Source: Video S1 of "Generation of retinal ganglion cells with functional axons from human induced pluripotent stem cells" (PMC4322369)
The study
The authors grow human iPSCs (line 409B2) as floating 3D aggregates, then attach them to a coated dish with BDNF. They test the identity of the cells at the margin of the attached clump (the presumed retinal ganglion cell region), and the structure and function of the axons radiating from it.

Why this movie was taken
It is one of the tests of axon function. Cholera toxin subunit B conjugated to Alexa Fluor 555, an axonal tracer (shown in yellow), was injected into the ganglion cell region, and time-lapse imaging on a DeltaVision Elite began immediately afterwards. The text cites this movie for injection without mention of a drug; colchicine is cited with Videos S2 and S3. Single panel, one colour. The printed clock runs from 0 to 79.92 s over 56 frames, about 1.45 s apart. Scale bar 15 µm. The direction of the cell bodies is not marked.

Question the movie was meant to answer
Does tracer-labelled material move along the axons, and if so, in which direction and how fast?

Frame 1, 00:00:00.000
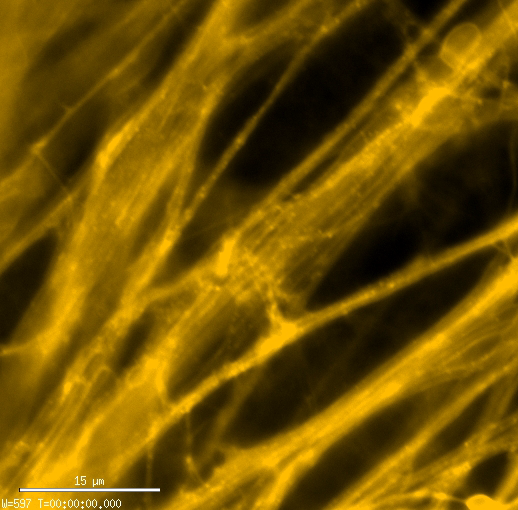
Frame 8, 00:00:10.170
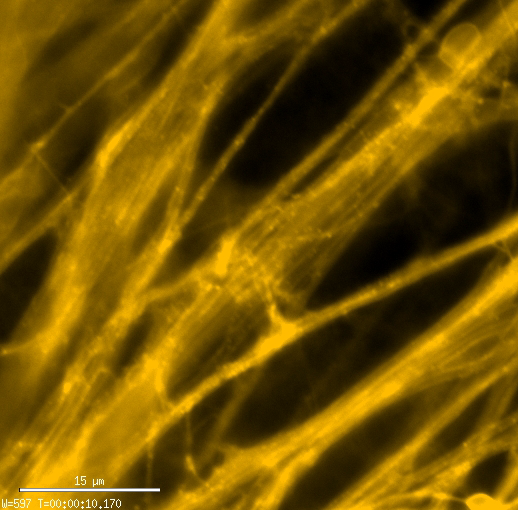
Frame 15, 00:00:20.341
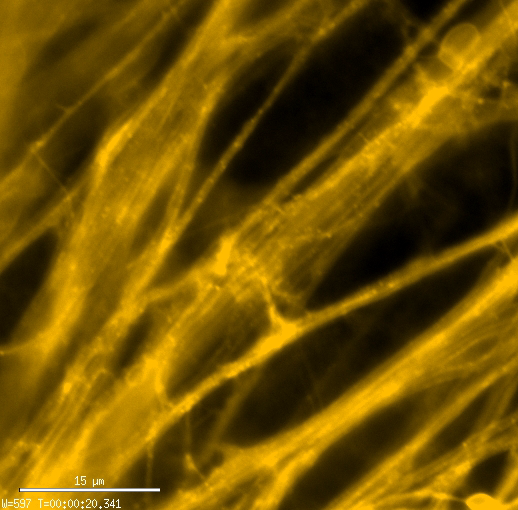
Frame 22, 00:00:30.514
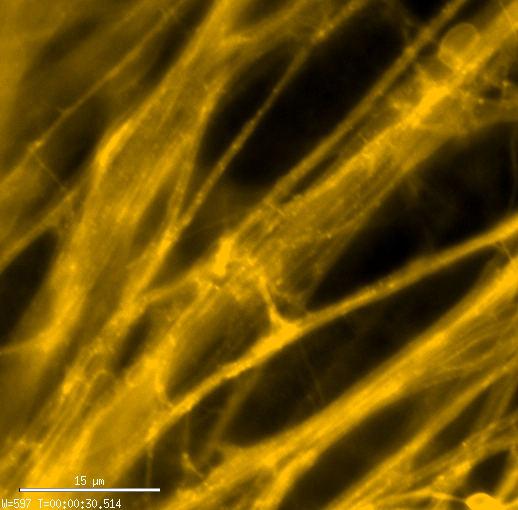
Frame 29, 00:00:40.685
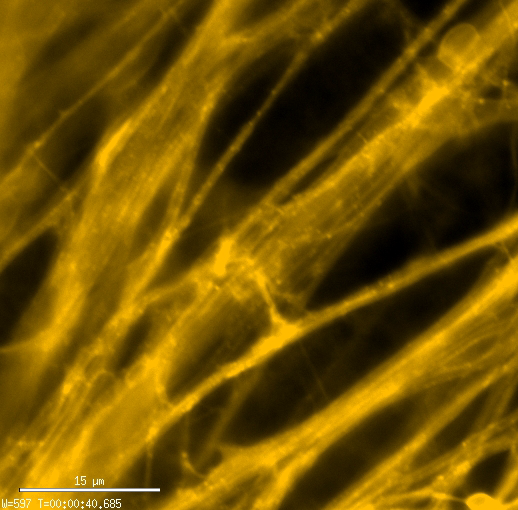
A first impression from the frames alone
A whole axon slides along its length at near-constant speed, carrying its beads and an attachment. Seen: the bead row advances in step toward the end beside the crossing patch, about 0.2 µm by 10 s, 0.8 by 41 s, 1.1 by 57 s and 1.5 by 77 s, with spacing kept, while field drift stays under 0.1 µm. The bright contact near the far end moves too. Established: kinesin or dynein cargo typically moves near 1 µm/s and carriers do not keep spacing. Inference: the axon translates as one body. Near-constant speed over 80 s fits poorly with a decaying elastic recoil from injection; steady pulling by an adhesion zipper, a contractile neighbour or towed growth fits better. A tracer assay could mistake such beads for very slow transport.

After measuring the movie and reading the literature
One thin axon creeps lengthwise with its beads
In a culture of human stem-cell-derived retinal neurons, one thin beaded nerve fibre out of nine measured shifts about 1.5 micrometres along its own length in 80 seconds with its beads moving together, though not perfectly rigidly, and neither the driver nor whether the inner core moves was tested.

Two tests that the claim needs could not be run: marking the inner core, and disturbing the presumed force. There is also no second untreated movie. What follows is therefore about motion of a membrane label.

The first reader saw a thin beaded fibre move along its own length with its beads. The motion is real. Of nine fibre paths measured, this one alone moves as a whole: 22 of 22 overlapping windows shift the same way, with a median of 1.53 µm in 80 s, and 20 reach 1.2 µm; no well-matched window in the other eight paths does. The same method returns zero for a synthetic still fibre and 1.61 µm for a rigid one moving at 20 nm/s. Lateral motion is at most 0.2 µm, width is steady, the adjacent central bundle is still, and patch shifts elsewhere reach only 0.2 µm. The speed is nearly constant, about 20 nm/s.

"As one body" needs narrowing. The contact and two beads keep their distance within about 2% over 15 and 22 µm. Locally, though, displacement ranges from 0.82 to 1.85 µm, wider than a rigid fibre gives, and the middle lags by 0.3 to 0.4 µm at 41 s. One weak bead lags its neighbour by 0.6 µm. Overlapping still structures may explain part of this. Upstream of the contact a bead moves 2.7 µm and closes up on it, and past the lower junction there is little motion. So a segment creeps; the whole axon is not shown to.

The proposed steady pull is untested, and the shortening behind the contact speaks against it as a full account. Relaxation after injection remains possible, because 80 s cannot exclude a decay over minutes. Zippering has the right speed but no advancing vertex is seen. Slow flow of label or cargo within a fixed shaft remains a real rival, since other fibres carry single creeping beads.

It does not repeat clearly: in Video S2, cited for colchicine, five of six beads on one fibre creep and one does not, near the pixel limit, and Video S3 swings sideways.

The passages and figures opened do not mention shaft sliding; the text calls the motion in this movie slow and fast anterograde flow. Figs S8 and S9 were unavailable. Nearest in print are axon-shaft zippering and bulk translocation in growing axons at 13 to 18 µm/h. What is left is one instance of a known kind, and a practical caution: check bead spacing before calling slow beads transport.

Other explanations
1. Slow cargo or slow flow, including flow of surface label, inside a fixed axon (about 25%). For: one membrane label only; single slow beads in C, M and B among still neighbours; uneven local displacement and one lagging bead; the paper claims slow flow. Against: contact and beads keep spacing over 22 µm; 22 of 22 windows move the same way.
The next three are causes within the creep reading, as rough shares of it:
2. Relaxation after injection (about 35%). For: imaging started right after injection; small shifts of differing sign in other fibres. Against: no decay in 80 s, but a time constant of minutes would look linear.
3. Shaft zippering (about 20%). For: 1.2 µm/min lies in the published 0.3-2 µm/min, about 2/3 at constant speed. Against: those are vertex speeds; the lower gap deepens slightly rather than closing; no lateral motion.
4. Growth-coupled bulk translocation (about 10%). Against: about 70 µm/h versus 13-18 µm/h and 1-50 µm/h; no growth cone in view. The rest (about 35%), including contractile or upstream feeding, is unassigned.
5. Stage drift, focus or repeated frames (about 3%): not supported.

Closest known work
Nearest: PMC5478281 (passages opened): axon-shaft zippering and tension in mouse olfactory explants; same speed scale, often constant speed; explant pull stretches axon paths and tracer points on a bundle separate by 3 µm. Differs: vertices are the measured object; cell type.
PMC5544698 (opened): coherent bulk motion of microtubules and docked mitochondria in growing axons, 13-18 µm/h; fast cargo separated by crossing slower paths. Differs: growth-linked, core marked, slower.
PMC3823856 (opened): bound beads, branch points and docked mitochondria advance with the axon; slower, Drosophila.
PMC10999686 (passages opened): bundled rat cortical and DRG axon tracts contract and pull aggregates over days; different scale.
Left as new: only the instance, in a human iPSC-derived culture with a membrane tracer, at about 70 µm/h with no visible growth cone.

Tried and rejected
Patch flow map: large arrows in dark gaps and at the caption edge are false matches. Co-moving residual kymograph: no clear carrier, low contrast. Shear-sum speed spectrum: no clean fast peak, so there is no working positive control for fast cargo and absence of carriers in this fibre is not claimed. Start-to-end matching without tracking: wrong-bead matches; replaced by a check. A first version of that test returned nothing. Gap profile for vertex motion: disturbed by beads. S2 right fibre: jittering particles, bead identity unsafe.

